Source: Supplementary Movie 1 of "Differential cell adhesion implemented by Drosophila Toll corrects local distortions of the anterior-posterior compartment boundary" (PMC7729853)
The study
The authors film the abdominal epidermis of living Drosophila pupae. Its histoblasts, epithelial cells that proliferate and replace the larval epidermis, are divided into anterior and posterior compartments. The study asks how the boundary between these compartments is kept straight, and what the transmembrane receptor Toll-1 and the actomyosin cytoskeleton each do in this.

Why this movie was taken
It is the control recording of Myosin II in histoblasts, to be compared with a matching movie of Toll-1 knockdown histoblasts. Single greyscale panel; the signal is Myosin II, most likely the endogenous regulatory light chain (sqh) tagged with Venus, brighter where there is more Myosin II. Myosin II can lie along cell junctions or in the apicomedial region, inside the cell outline. Live confocal imaging; 81 frames, with a printed clock running from 00:00 to 20:00 (read as min:s, so about 15 s per frame). The exact pupal age, the compartment shown, the orientation and the scale are not stated for this movie.

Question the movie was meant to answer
How is Myosin II distributed in control histoblasts, and does its distribution within the cells change over time?

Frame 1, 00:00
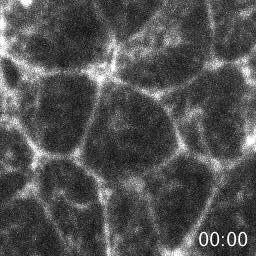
Histoblasts form a single-layered epithelium, and each cell is ringed near its apex by an adherens-junction belt carrying actin and Myosin II. Myosin II minifilaments slide actin filaments past one another. Along junctions this puts the cell edges under tension; in the apicomedial meshwork inside the outline it can pull the junctions inward. In other epithelia, Rho1 and Rho kinase assemble this medial network in pulses by phosphorylating the regulatory light chain, and the network then disassembles. The movie asks how control histoblasts divide Myosin II between these two pools, and whether the division shifts over minutes, as a baseline for Toll-1 knockdown.

At the start, the junctional pool dominates: Myosin II outlines nearly every cell and is densest where three or more cells meet, probably because several cortices converge there. The medial pool is uneven. The central cell holds only a faint patch, while its right-hand neighbour carries a short strand, a lower-left cell a curved one, and the cell above a broader, diffuse patch. Neighbours therefore differ in medial Myosin II, which would fit unsynchronised pulses, but stable differences between cells, or an optical section cutting them at different depths, could look the same in one frame.

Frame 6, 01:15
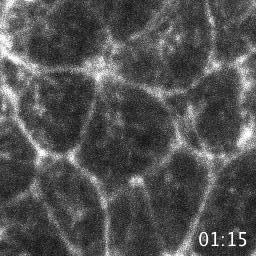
The histoblasts remodel their medial Myosin II within tens of seconds, while the junctional belt keeps its layout. In the right-hand neighbour, the loose strand gathers into a compact streak by about 00:45 to 01:00, then loosens slightly. The cell above does something different: its broad patch thins and leaves a few small foci. The lower-left cell loses its curved strand and later carries a diffuse patch deeper inside its outline, while the left-hand cell, nearly empty medially at first, gains foci from about 01:00. The central cell changes little.

Neighbours changing in different ways argue against the fixed differences I raised earlier, and against a focus shift alone. Local assembly, contraction and disassembly of minifilaments is the likely cause, though one rise or fall per cell does not yet show repeated pulses. Below the central cell, Myosin II also condenses into a tight focus at the junction. No outline shrinks clearly, so any medial pull is probably small or resisted by the junctions.

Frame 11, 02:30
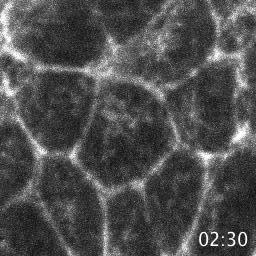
The central histoblast now builds up its own medial Myosin II. Its faint patch strengthens from about 01:30, and by 02:15 to 02:30 it has spread into a loose, branched network across the upper half of the cell. The left-hand cell then does the reverse: its foci persist to about 02:00 and have largely faded by 02:30. The cell above draws its small foci into a denser, angled cluster by 01:45, which then loosens. These offset changes suggest that each cell largely controls its own medial network, probably through local Rho kinase activation.

The right-hand neighbour gives the first hint of repetition: its streak opens into loose strands by 02:00, gathers again more weakly at 02:15, then thins. One weak return does not establish a rhythm.

Junctional Myosin II also shifts: the tight focus below the central cell weakens, while its border with the right-hand neighbour becomes more continuous, although a slight focus change could contribute. The central cell does not clearly shrink, so its growing network produces no obvious apical constriction.

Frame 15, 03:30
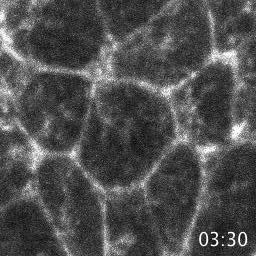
The central histoblast now takes down the medial network it built, completing one rise and fall. Its meshwork thins from 02:45, leans toward the left-hand border by 03:00, and by 03:30 only faint strands remain. Minifilament disassembly, probably by myosin phosphatase acting on the regulatory light chain, would explain a loss within a minute.

The left-hand cell gives better evidence of repetition: medial Myosin II, low at 02:30, returns in its lower half by 03:15 and resolves into foci by 03:30. That second rise, about two minutes after the first, supports recurrent assembly, though not a fixed period. The cell above again condenses a broad patch into a small cluster, and the cell below the central one builds a patch of its own.

The right-hand neighbour keeps its meshwork on the side facing the central cell while its apex begins to narrow, both its sides drawing closer and its lower edge moving inward, and the central cell widens slightly. Medial contraction in the neighbour would fit, but pushing by surrounding cells cannot be excluded.

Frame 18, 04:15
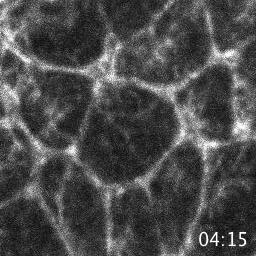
The right-hand neighbour contracts while it concentrates medial Myosin II against its border with the central histoblast. Its open meshwork draws together by 03:45, forms a dense band beside that border at 04:00, and begins to loosen by 04:15. The apex is now about a fifth narrower than at 02:30, with both sides drawn inward and the shared border bowing toward it, while the central cell, left with faint strands, widens by a few per cent. A contracting network attached to the junctions could pull a passive neighbour in this way. The central cell's upper and lower edges move slightly inward as it widens, which fits sideways stretching, although wider tissue deformation remains possible.

The left-hand cell joins its foci into branched strands that reach toward its lower-right border, its strongest medial signal so far. The cell above also rebuilds, spreading its cluster into strands and a broader network. In the lower-left cell, diffuse medial Myosin II gathers from about 03:45 into a thin strand that spans the upper part of the cell by 04:15, probably actomyosin bundled under tension. Recurrent assembly thus varies in duration and shape between cells.

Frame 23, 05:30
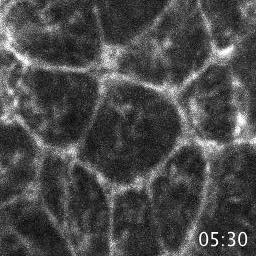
The central histoblast assembles a second medial network, so it too now shows recurrence. It is almost empty medially at 04:30, gains a patch in its upper half by 05:00, and by 05:15 to 05:30 draws this into a small branched cluster. This comes roughly three minutes after its first peak, too few cycles to call a period. The network forms in the same half of the cell but stays more compact, and the outline barely changes, so a repeated pulse need not constrict the apex.

The right-hand neighbour loosens its band without emptying: diffuse medial Myosin II remains, foci return from 05:15, and by 05:30 a streak lies just inside the border. The cell stays narrow and the border stays bowed throughout. Sustained medial pull could therefore still be holding it, although slow elastic recovery would look the same.

The left-hand cell aligns its network into a long strand at 04:45, then breaks it into fading patches, while the cell above condenses a cluster by 05:15. Timing thus remains cell-specific, and the junctional belt persists throughout.

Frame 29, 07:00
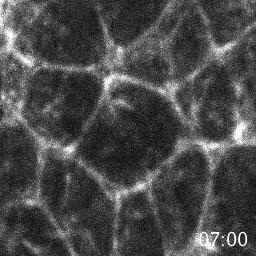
The central histoblast redistributes its medial Myosin II instead of clearing it. The small cluster opens into a faint network by 05:45 to 06:00, then gathers toward the upper-left corner from 06:30 and forms a short curved bundle by 07:00. This condensation follows the last by only about a minute and a half, so recurrence looks irregular. The nearby junctional corner also brightens, perhaps through shared Rho kinase activity or flow into the junction, though no transfer is visible.

The cell above turns its cluster into a thin strand that crosses the cell from 06:30. A bundle under tension is plausible, but a membrane fold or underlying border entering focus could look similar. The left-hand cell, faint around 06:15 to 06:30, forms an angled strand by 07:00.

The right-hand neighbour keeps a streak near the shared border and stays narrow, yet that border becomes slightly straighter, so medial Myosin II alone does not set the bowing. Below the central cell, patchy junctional Myosin II consolidates into a denser segment, so the belt is being remodelled too.

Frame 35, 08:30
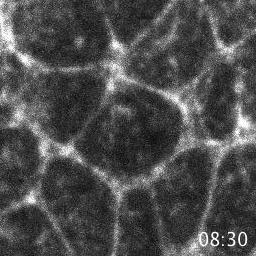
The central histoblast condenses its latest medial assembly as tightly as at any time so far, while strengthening part of its junctional belt. The curved bundle compacts into a dense patch by 07:30 to 07:45, then persists as a weaker short strand in the same place. After this condensation the apex shrinks by about 4% up to 08:30, too little to separate medial pull from a shift of neighbours. From 08:00, Myosin II thickens along the border with the right-hand neighbour, round to the vertex with the cell above. The upper border loses its arch and straightens, as rising line tension would predict, although a pull from either cell could do the same. Below, the dense junctional segment I noted loosens, so reinforcement is local.

The left-hand cell completes another rise and fall: its strand becomes a cluster of foci by 07:30 to 07:45, and mostly diffuse signal remains by 08:15. In the cell above, the crossing strand breaks into a focus and fragments, partly realigns, then separates again. Such instability favours a medial bundle over a membrane border. The lower-left cell similarly loses its strand, and in the large upper-left cell a small round focus appears at 08:15 and is distinct by 08:30.

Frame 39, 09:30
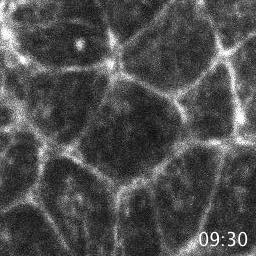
The right-hand neighbour shifts from a diffuse medial pool toward a well-defined junctional belt. Its medial haze beside the central histoblast thins from 08:45. Its border with the cell above narrows into a continuous line by 09:15, and the broken segments along its far side join up. Minifilaments may be disassembling medially while others assemble at junctions, or a small change in tilt or focus may have brought this cell's belt into the optical section. The sharpening is therefore not proof of transfer.

The central histoblast finally clears most of its short medial strand, leaving a faint patch. The reinforcement I described at 08:30 proves partly transient: Myosin II thins along the upper border but stays dense on a short segment below the vertex with the right-hand neighbour.

Elsewhere, the cell below and left of the central one assembles medial foci from 09:00 and a loose network by 09:30, as the cell above loses its strands. The large upper-left cell strengthens one compact, nearly stationary focus, a more persistent form of medial accumulation.

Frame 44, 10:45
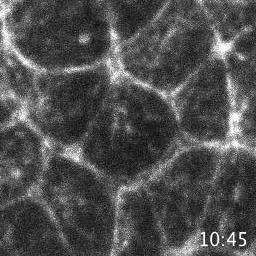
The central histoblast begins to contract as it reassembles medial Myosin II. After about a minute of near absence, strands and foci form by 10:30 to 10:45, again mainly in its upper half, and between 09:45 and 10:45 the apex loses about 5% of its area. That is what a network pulling on the junctions would do, though a pull from neighbours is not excluded.

The right-hand neighbour's junctional belt loses its even layout as Myosin II concentrates at its top vertex. From 10:15 the vertex thickens, and by 10:45 it is a dense cluster, while the adjoining ends of the border with the cell above and of the far border thin. Flow along the junctions into the vertex would fit, but so would local assembly with separate loss nearby, or a slight tilt. The belt I described as sharpening at 09:30 was therefore short-lived here, although medial Myosin II in this cell stays low.

The border with the central histoblast changes the other way: its short dense segment spreads into a thinner line reaching toward the lower vertex. The cell above rebuilds a strand from 10:15. The upper-left cell's compact focus persists but dims, so it is long-lived rather than pulsing like the networks.

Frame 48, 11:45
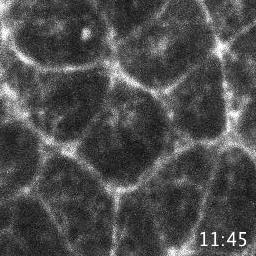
The central histoblast strengthens its medial network and keeps contracting: the network broadens by 11:30 and shows loose foci at 11:45, its strongest medial signal in several minutes, while the apex reaches about 8% below its size at 09:45. This is the clearest match so far between a medial assembly and apical shrinkage in this cell, although cause is not shown.

Meanwhile Myosin II leaves most of the border with the right-hand neighbour, so the extension I noted at 10:45 was brief. By 11:15 to 11:30 the signal is confined to a short, dense upper segment that stops abruptly, and by 11:45 it has thinned to a small focus. Local loss, shortening of an actomyosin cable, or a tilt carrying the lower junction out of focus could explain this. The upper end of that border moves in toward the central cell, as contraction of the cell would predict, and Myosin II stays dense along its upper border, so line tension there could contribute.

The cell above draws its strand into a compact cluster, while the far-left cell loses its foci. The upper-left cell's focus brightens again, so its dimming was a fluctuation, not the start of disassembly.

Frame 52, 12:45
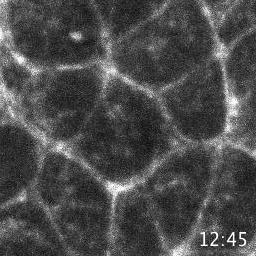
The central histoblast stays contracted, near its smallest size so far, as its medial network weakens: foci gather into a compact cluster by 12:15, which then fades, while faint foci appear in its usually empty lower half by 12:45. The right-hand neighbour, poor in medial Myosin II, widens by roughly a tenth as their shared border moves toward the central cell. One cell contracting while a medially weak neighbour yields would explain this, though force was not measured.

The two cells also restore Myosin II along that border within about 45 seconds. A faint line appears by 12:15 and runs nearly vertex to vertex by 12:30, so the loss I described at 11:45 was brief. Minifilament reassembly would explain this, but the central cell's opposite border also sharpens, so a slight focus or tilt change may have contributed to both the loss and the return.

The left-hand cell briefly forms a V-shaped strand at 12:00, reaching its upper border, then loses it. That border's Myosin II separates into denser segments with a thin gap, and its smooth arch becomes more angular. Uneven tension is plausible, but a brief pull from the strand is unproven. The cell below rebuilds a curved strand by 12:45.

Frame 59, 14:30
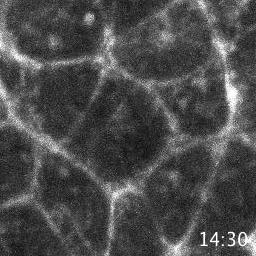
The central histoblast relaxes: its apex expands by about 12% between 12:45 and 14:30 as its medial network dwindles to a faint strand. Loss of medial pull would allow this, although stretching by neighbours would look the same. So the earlier contraction was reversible.

The right-hand neighbour renews its medial Myosin II after several minutes in which its junctional belt dominated. Faint signal appears around 13:15 to 13:30, and by 14:15 to 14:30 several foci dot the cell, so its 09:30 state was a phase, not a lasting switch. A dense clump against its outer junction also brightens, probably on the adjoining cell's side.

The left-hand cell peaks medially near 13:00 and then loses most of that signal while its borders sharpen. Myosin II fills the gap in its upper border and forms a straight line down part of its border with the central histoblast. Junctional assembly and tension would fit; a slight tilt could contribute. In the far lower-left corner cell, a bright medial arch rises around 13:00 and is fading by 14:00.

The upper-left cell's compact focus shifts toward the right border, so "nearly stationary" no longer holds, and a second focus forms deeper inside from 14:00. Cortical flow could carry the first, though gradual assembly on one side and loss on the other would look similar.

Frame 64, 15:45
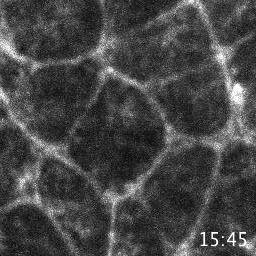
The far-left cell assembles a strong medial pulse against its border with the cell below and left of the centre. Myosin II rises there from 14:45, forms an arch by 15:00, condenses into a dense cluster by 15:15 to 15:30, then loosens. The border stays distinct and barely moves, so the pulse is probably resisted or weakly coupled to the junction.

The right-hand neighbour loses its medial foci by about 15:15, ending its renewed phase quickly. Along its outer side, the dense clump now stands clear of the thin junctional line and lies in the adjoining cell, where it is probably cortical Myosin II.

The upper-left cell's long-lived focus flattens near the right border at 14:45 and is gone by 15:00, through disassembly, merging with the belt or leaving focus. The central cell stops expanding at about 15:00 and rebuilds strands in its upper half, gathering them into a patch by 15:45, while Myosin II thickens along its upper border; both pools can rise together.

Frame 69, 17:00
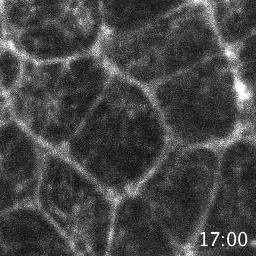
The right-hand neighbour expands clearly, by roughly a fifth or more in apical area, while its medial Myosin II stays low. Its outer and lower edges move outward but the border with the central histoblast holds its place. Weak medial pull may let the apex relax, though stretching by adjoining cells is equally possible, since the cell above shifts the same way. A short medial strand at 16:30 disperses within about 30 seconds. Along its lower border, diffuse Myosin II draws into a defined band by 16:45 to 17:00, through junctional assembly or a slight focus change.

The central cell does the opposite: its patch lasts until about 16:30, then fades to faint traces, while its apex shrinks by about 5% and its upper border stays dense. This is a second contraction that accompanies a medial assembly, again with cause unproven.

The far-left cell ends its pulse by about 16:15, roughly 90 seconds after it began, with its border still largely unmoved. The left-hand cell, expanding until about 16:45, rebuilds a meshwork from 16:30, and the upper-left cell assembles foci and curved strands. Its lost compact focus therefore did not end medial assembly there.

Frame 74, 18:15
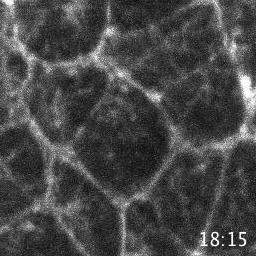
The left-hand histoblast contracts as it draws its meshwork into a strand along its length: its apex loses roughly 7 to 9% of its area from 17:00 to 18:15 while medial Myosin II rises. The left-hand and central cells also open gaps in the Myosin II along their shared border while both hold medial Myosin II. The line is continuous at 17:00, thins by 17:45, gaps by 18:00 and at 18:15 leaves a short lower segment and a faint upper arc. Local minifilament disassembly would explain this, but a slight tilt could too, as the cells also shift together by 18:15. The central cell widens slightly and rebuilds a patch in its upper half from about 17:45, its favoured site again.

Along the central cell's upper border, Myosin II gathers at the vertex with the right-hand neighbour and the cell above, while the junction just below it thins. Flow into the vertex or separate assembly and loss could do this, as at 10:45. The right-hand neighbour forms one medial focus at 17:45 that soon loosens, and the cell below and left of the centre gathers its foci into a patch that ends up near its left border.

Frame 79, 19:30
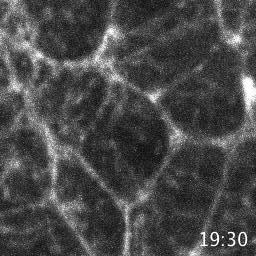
The central histoblast contracts again as its medial patch strengthens. Myosin II in its upper half peaks around 18:45 to 19:00 and moves toward the upper-left corner, where streaks remain, while the apex shrinks by nearly a tenth by 19:30. This is the third such pairing of medial assembly and shrinkage since 10:00, but the left side moves inward together with adjoining cells, so its own network is not proven to be the cause.

The left-hand cell narrows its strand by 18:45, its highest medial signal of the recording, and shrinks modestly until about 19:15; the strand then breaks into scattered foci and short streaks. Along the border between the two cells, a thin line of Myosin II returns by 18:30, nearly vanishes by 19:00, reappears at 19:15 and is broken again by 19:30, so the gaps at 18:15 were part of a fluctuation. Rapid local minifilament turnover is plausible, and the dense borders nearby argue against a whole-field focus change, but local tilt remains possible.

Myosin II becomes denser at the central cell's upper-right vertex around 19:00, and the adjoining border between the right-hand neighbour and the cell above becomes clearer by 19:15. That neighbour stays poor in medial Myosin II, while the lower-left cell builds a new patch.

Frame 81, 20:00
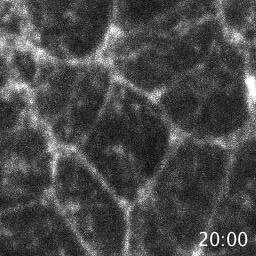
The left-hand and central histoblasts regain Myosin II along their shared border just as the left-hand cell takes down its medial network. Its streaks fade by 19:45 to mostly diffuse signal, while the border extends downward from its upper vertex and by 20:00 runs as a thin line most of the way. Minifilaments may be turning over separately in the two pools; transfer between them is not visible, and a slight tilt could sharpen the border.

The central cell keeps a few foci near its upper-left corner but also builds a patch and short strand in its lower half, so its favoured upper site is not exclusive. It is still shrinking, a few per cent since 19:30. Its border with the right-hand neighbour weakens, while the vertices at either end stay dense.

Over the 20 minutes, these control histoblasts keep a persistent but locally fluctuating junctional belt, while medial Myosin II coalesces and disperses repeatedly, irregularly and largely independently in each cell. Several assemblies coincide with apical shrinkage of about a tenth that later reverses, and the central cell ends only a few per cent smaller than it began. The pulses thus look like reversible contractions rather than net constriction. This is the baseline for Toll-1 knockdown.

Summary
Histoblasts carry Myosin II in two pools: a junctional belt that can tension cell borders, and an apicomedial network that can pull on them from inside. Throughout the 20 minutes, the belt kept outlining the cells and stayed dense at many vertices, yet single borders changed within a minute. The central cell's border with its right-hand neighbour lost most of its Myosin II by 11:45 and regained it by 12:30; its left border fluctuated from 17:45 to 20:00.

Medial networks coalesced and dispersed repeatedly. The central cell's assemblies were strongest or most condensed near 02:15, 05:15, 07:30, 11:45, 16:00 and 19:00; the left-hand cell peaked near 04:15, 07:30, 13:00 and 18:45. Apical areas pulsed too. The right-hand neighbour narrowed by about a fifth as its medial band formed (02:30 to 04:15). The central cell shrank by about 10% from 09:45 to 12:30, regained about 15% by 15:00, then shrank by about 8% to 16:45 and again after 18:15. Local Rho kinase activation and phosphatase-driven disassembly probably underlie the turnover, but neither was imaged.

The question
Control histoblasts hold Myosin II along junctions, with enrichment at many vertices, and in uneven medial networks that differ between neighbours (00:00, 04:15). The distribution does change: medial Myosin II gathers into strands, clusters and foci and disperses again over about one to three minutes, recurring every two to six minutes without a fixed period or obvious synchrony. In larval epidermal cells of the same tissue, actin foci recur about every three minutes (PMC7132776). The junctional pool is steadier in layout but fluctuates locally (11:45 to 12:30).

The movie answers clearly that the medial pool is pulsed, and suggests that some pulses contract the apex reversibly. In the left-hand cell, the rate of shrinkage rises with medial Myosin II (correlation about -0.6); in the central cell the match is weaker, and the 02:15 and 05:15 assemblies brought almost no shrinkage. Neighbours change size in different phases, which argues against a shared focus drift, but local tilt, pulling by neighbours and exchange between pools remain open. Toll-1's role needs the matching movie.

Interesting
First, neighbours seem to trade area. The central cell widened while the right-hand neighbour narrowed (02:30 to 04:15), and the neighbour widened while the central cell was at its smallest (12:00 to 12:45). Medial pull in one cell could stretch a medially weak neighbour; outside forces could do the same. Confidence is moderate for the shape changes, low for cause. Medial laser ablation, with a membrane marker to trace area, would test it.

Second, the upper-left cell kept a compact focus from 08:15 to 14:45, far longer than most networks; it wandered to and fro before reaching the right border. It may be a stable actomyosin node carried by cortical flow, but a vesicle or midbody remnant is possible. Persistence is fairly certain, identity is not. Z-stacks with F-actin, Rho kinase and midbody markers, and FRAP, would help.

Third, the lower borders of the left-hand and central cells align into a nearly straight Myosin II line from about 14:00 to 17:30, then kink again by 19:00. Shared tension could align them transiently; tissue drift is an alternative. Confidence is low to moderate. Recoil after junction ablation, with a compartment marker, would test it.

